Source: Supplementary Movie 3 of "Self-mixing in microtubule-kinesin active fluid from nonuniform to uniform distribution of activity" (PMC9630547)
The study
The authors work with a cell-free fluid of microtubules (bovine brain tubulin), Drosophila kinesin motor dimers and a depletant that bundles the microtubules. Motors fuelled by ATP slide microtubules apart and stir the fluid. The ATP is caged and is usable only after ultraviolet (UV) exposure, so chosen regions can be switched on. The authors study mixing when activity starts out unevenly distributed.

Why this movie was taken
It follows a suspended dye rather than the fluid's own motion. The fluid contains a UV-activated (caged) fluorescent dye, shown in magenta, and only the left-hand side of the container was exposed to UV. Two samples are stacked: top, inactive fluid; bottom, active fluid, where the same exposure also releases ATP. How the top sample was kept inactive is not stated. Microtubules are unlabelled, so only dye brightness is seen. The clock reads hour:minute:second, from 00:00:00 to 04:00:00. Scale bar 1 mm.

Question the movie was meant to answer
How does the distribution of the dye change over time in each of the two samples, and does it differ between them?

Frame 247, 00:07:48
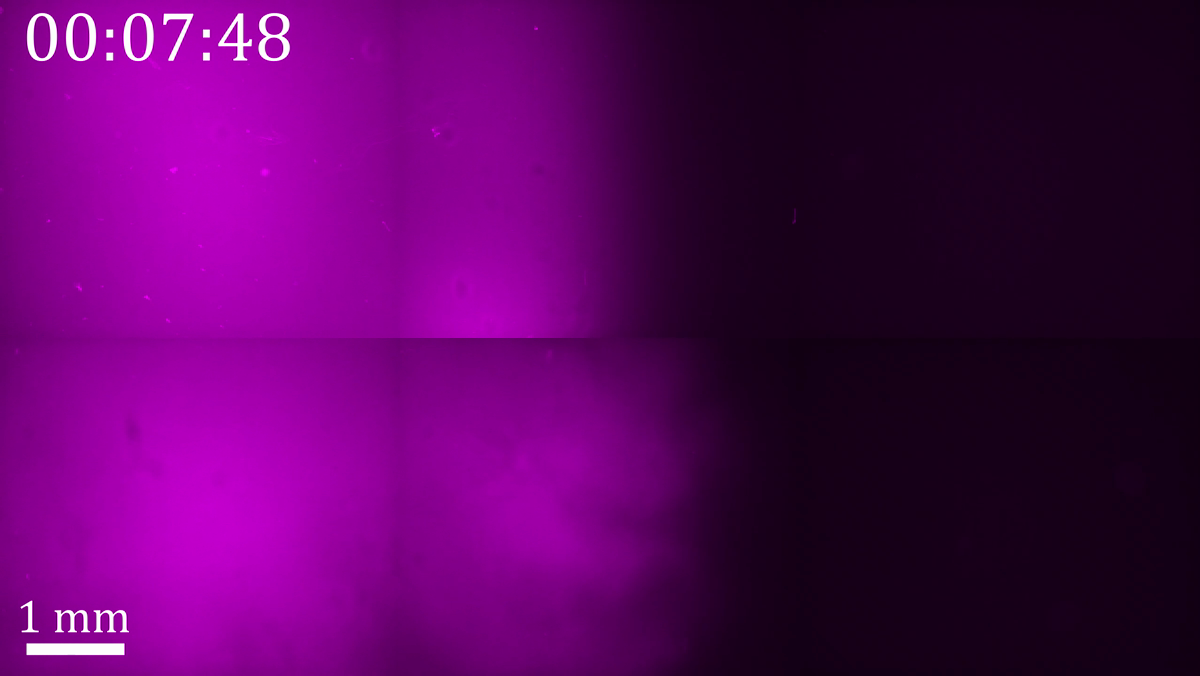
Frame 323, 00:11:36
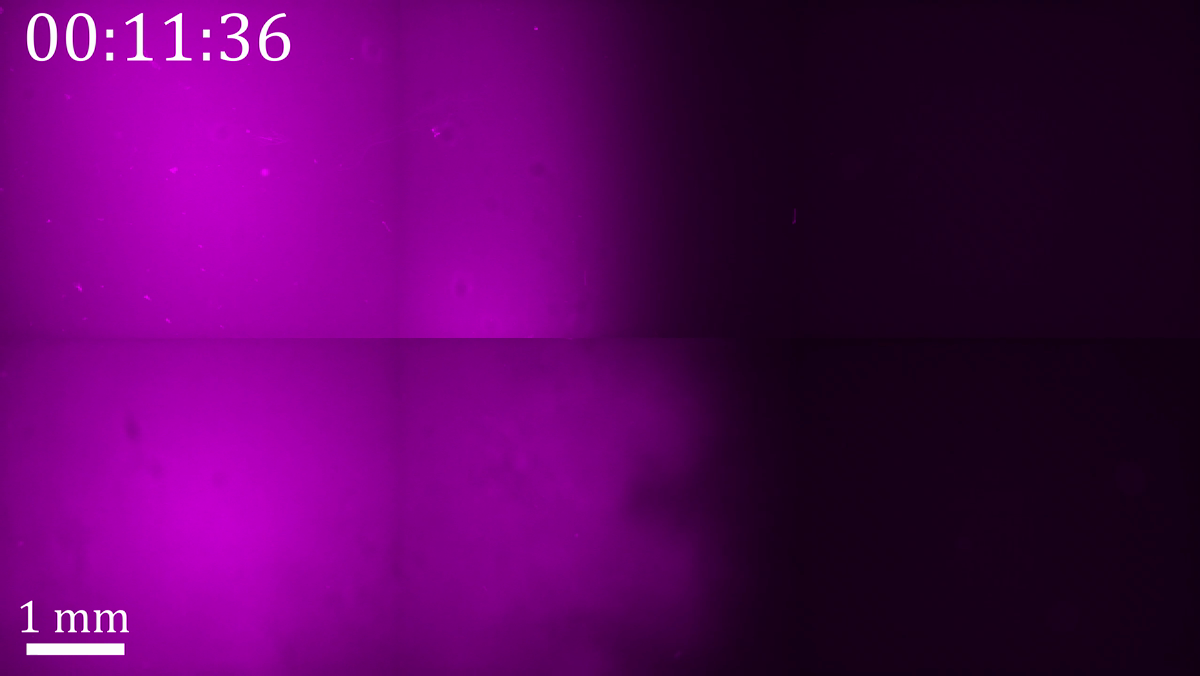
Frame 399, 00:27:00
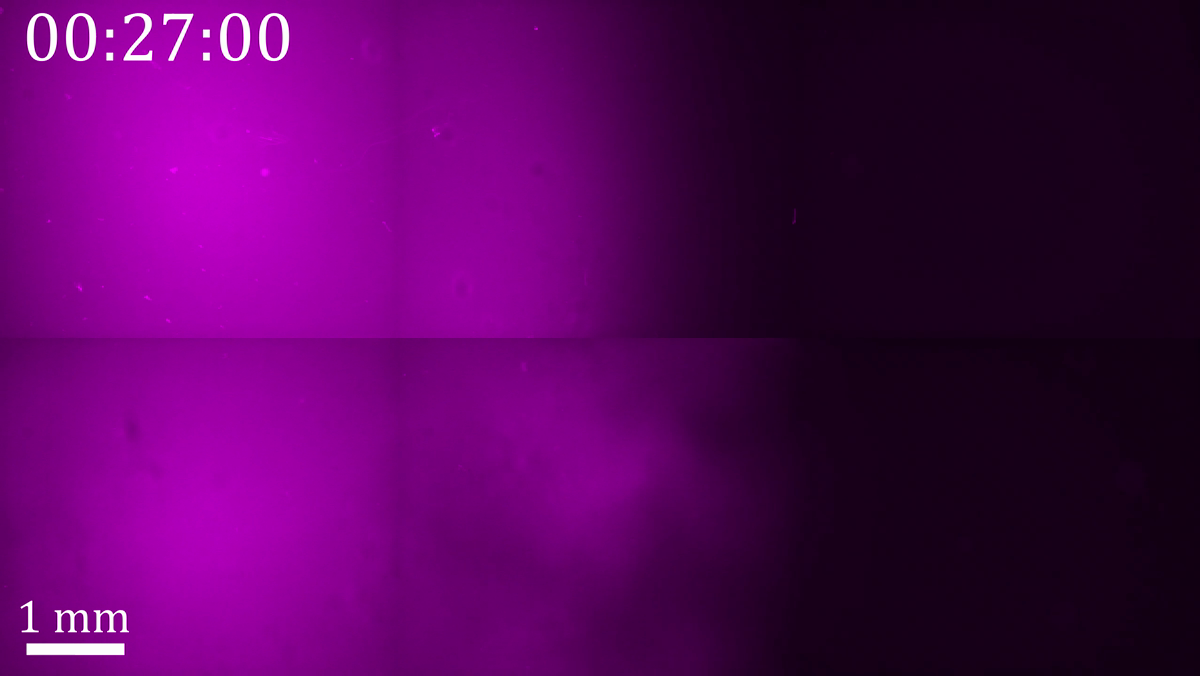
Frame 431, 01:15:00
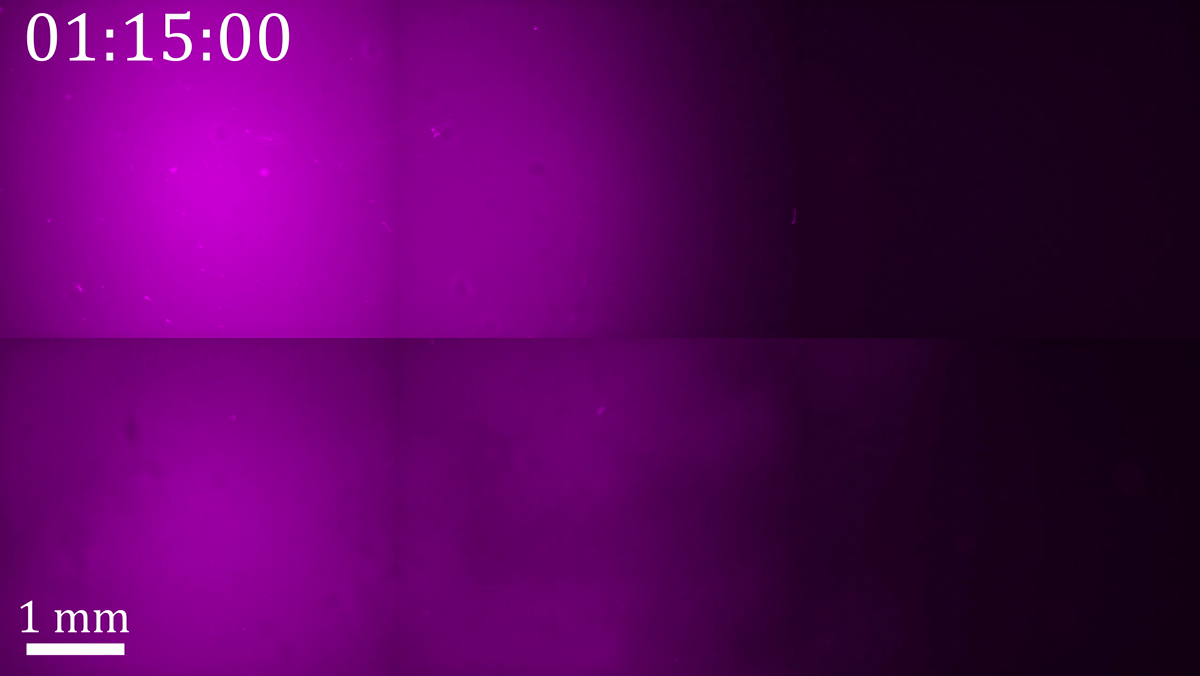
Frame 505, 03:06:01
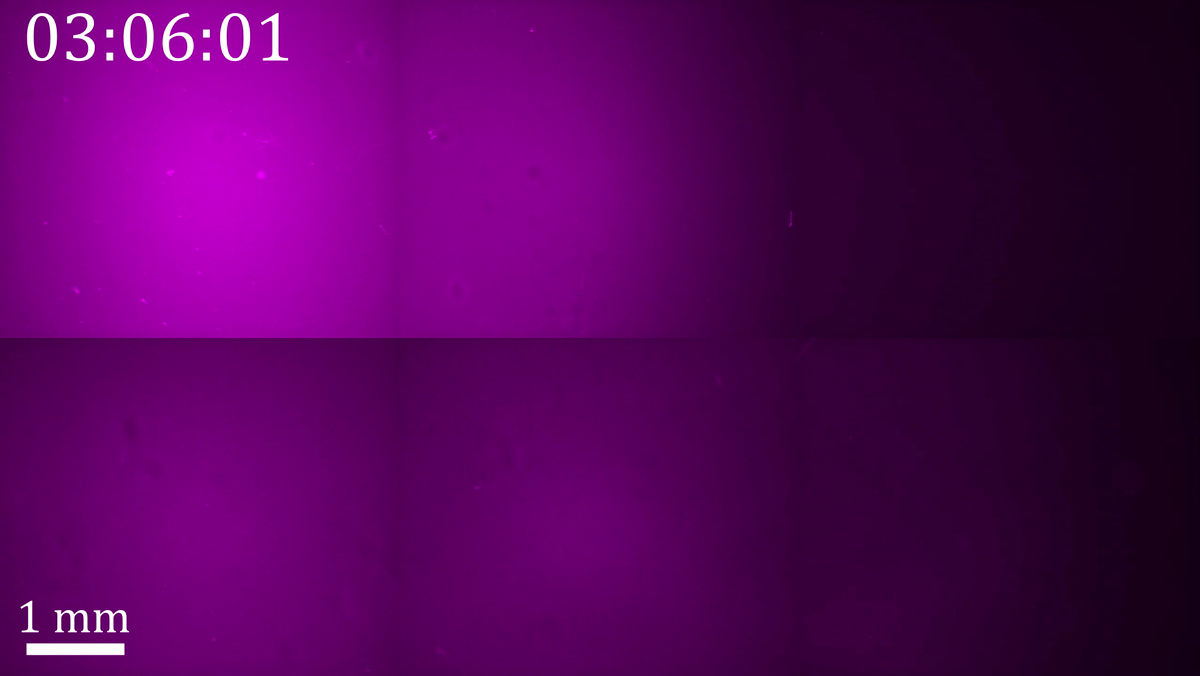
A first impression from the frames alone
Long-range dye transport seems to start late, after many minutes of vigorous local folding. Seen: for about the first 12 min lobes and inlets turn over repeatedly while the outer front gains only a few tenths of a millimetre. Between 00:27:00 and 01:15:00 the faint front moves about 1.5 mm, then slows. A constant effective diffusivity would give the fastest advance at the start, so slow, then fast, then slow is unexpected. Inference: stirring may at first be confined to the ATP-rich zone and trap dye at its edge, while fluid beyond is still a passive network. Outward transport would rise only once ATP spreads and activates that network. Growth of larger flow structures is another possibility. The tile seam near the front around 00:21:00–00:27:00 could hide its leading part and fake a delay.

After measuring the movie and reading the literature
Dye spreading in active fluid starts without delay
In this one stirred sample the outer edge of the dye moves fastest in the first 15 minutes and more slowly afterwards, so the suspected late start of long-range mixing is not there.

Limits first. There is one active sample, in compressed display grey levels, with no flow velocities or ATP signal, and the active edge is already folded in the first frame. A lag of a minute or two, or before filming, cannot be tested.

The question was whether dye in the stirred sample first churns in place and only later spreads outward. The lobes and inlets are real, but the outer edge advances throughout, and fastest at the beginning. After correcting tile shading and using only fully refreshed video frames, the 5%, 10%, 20% and 30% contours were each fastest in the first 15 min, in 8 of 8 horizontal bands. On raw brightness the first 12 min gain 0.65-1.04 mm, depending on threshold; the 48 min from 27 to 75 min gain 0.90-1.44 mm.

I then asked what diffusivity turns each profile into the next. The unstirred sample gave a steady 245-299 um2/s, constant as it should be, though about 2.5-3 times the authors' 97.4, so absolute values are not trusted. The stirred sample gave 992, 493, 992, 665, 992 and 330. A planted delay was recovered. A transport delay of 12 or 27 min fitted the 15-min profile two to three times worse than constant transport; at 60 min the profile alone cannot tell them apart.

Several measurements go the other way. The faintest raw front slows at 12-27 min and then speeds up (87, 18, 30 um/min), but the unstirred control does the same (44, 10, 25), so this is not caused by stirring. Tile seam and dark pixels frozen between keyframes are the likely cause; one refresh moves the control front 0.7 mm. The contour at half the plateau is fastest early in only 2 of 8 bands, and squared dye mass beyond 6.8 mm grows fastest at 60-105 min. Transport is therefore uneven, but it is not late in starting.

In Movie 5, dye contrast on a 1 mm checkerboard decays steadily from 2 min.

The proposed mechanism is already the authors' own: a passive crosslinked network must be melted by arriving ATP. In another sample they show flow ending near the boundary and lagging the dye-inferred profile (Supplementary Fig. 7), and say melting can delay the activity interface. That supports the premise that stirring is confined early; it does not produce a dye delay here. Their dye norms also fall from time zero (Fig. 5b).

Nothing new remains beyond ruling out the delay in this movie.

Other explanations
(1) Stirring confined to the ATP zone, delaying dye until the network beyond melts. The premise has support in another sample: Supplementary Fig. 7b shows flow ending near the boundary at 5 min 12 s. The predicted dye delay fails here (misfit 0.052-0.078 against 0.023-0.032). About 0.05 as a delay of 10 min or more; a lag of a minute or two, or before clock zero, is not excluded. (2) Later growth of larger flow structures: would raise D later; D does not rise above its first value. Velocities not measured. About 0.05. (3) Seam, compression and change of clock step producing the appearance: the control shows the same dip and the 0.7 mm keyframe jump. About 0.7 as a contributor; what misled the reader cannot be proved. (4) Fading of the active plateau to 0.53 (control 1.04-1.08): affects the 50% contour, not the outer ones; cause untested. (5) Chance large eddies giving the 15-60 min lull: plausible, about 0.6 for that residual.

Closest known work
PMC9630547 (source paper, opened) is the nearest. Same: this movie, and the idea that arriving ATP must melt a passive network, delaying the activity interface. Differs: it reports no delayed dye transport, and its dye norms fall from time zero. Left as new: nothing positive; only a check that rules out a delay in this movie. Not opened, abstracts from search only: PMC9145994 (superdiffusive tracers in bacterial turbulence), PMC10403238 (advective transport in actomyosin-microtubule composites), PMC8263611 (active droplet coupled to passive oil); none concerns a dye front at an activity boundary as far as the abstracts show.

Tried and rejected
Single erf fit to the active profile: unstable, even negative D. Flat field from tile 1 alone: left a seam step, replaced by a common tile model. All frames after 15 min: dark regions refresh mainly at keyframes. Squared displacement of low contours as a superdiffusion test: the unstirred control rises too. My first wording 'fastest early at all contours' was too wide: the 50% contour does not behave so. The 60-min profile alone cannot separate constant from delayed transport.

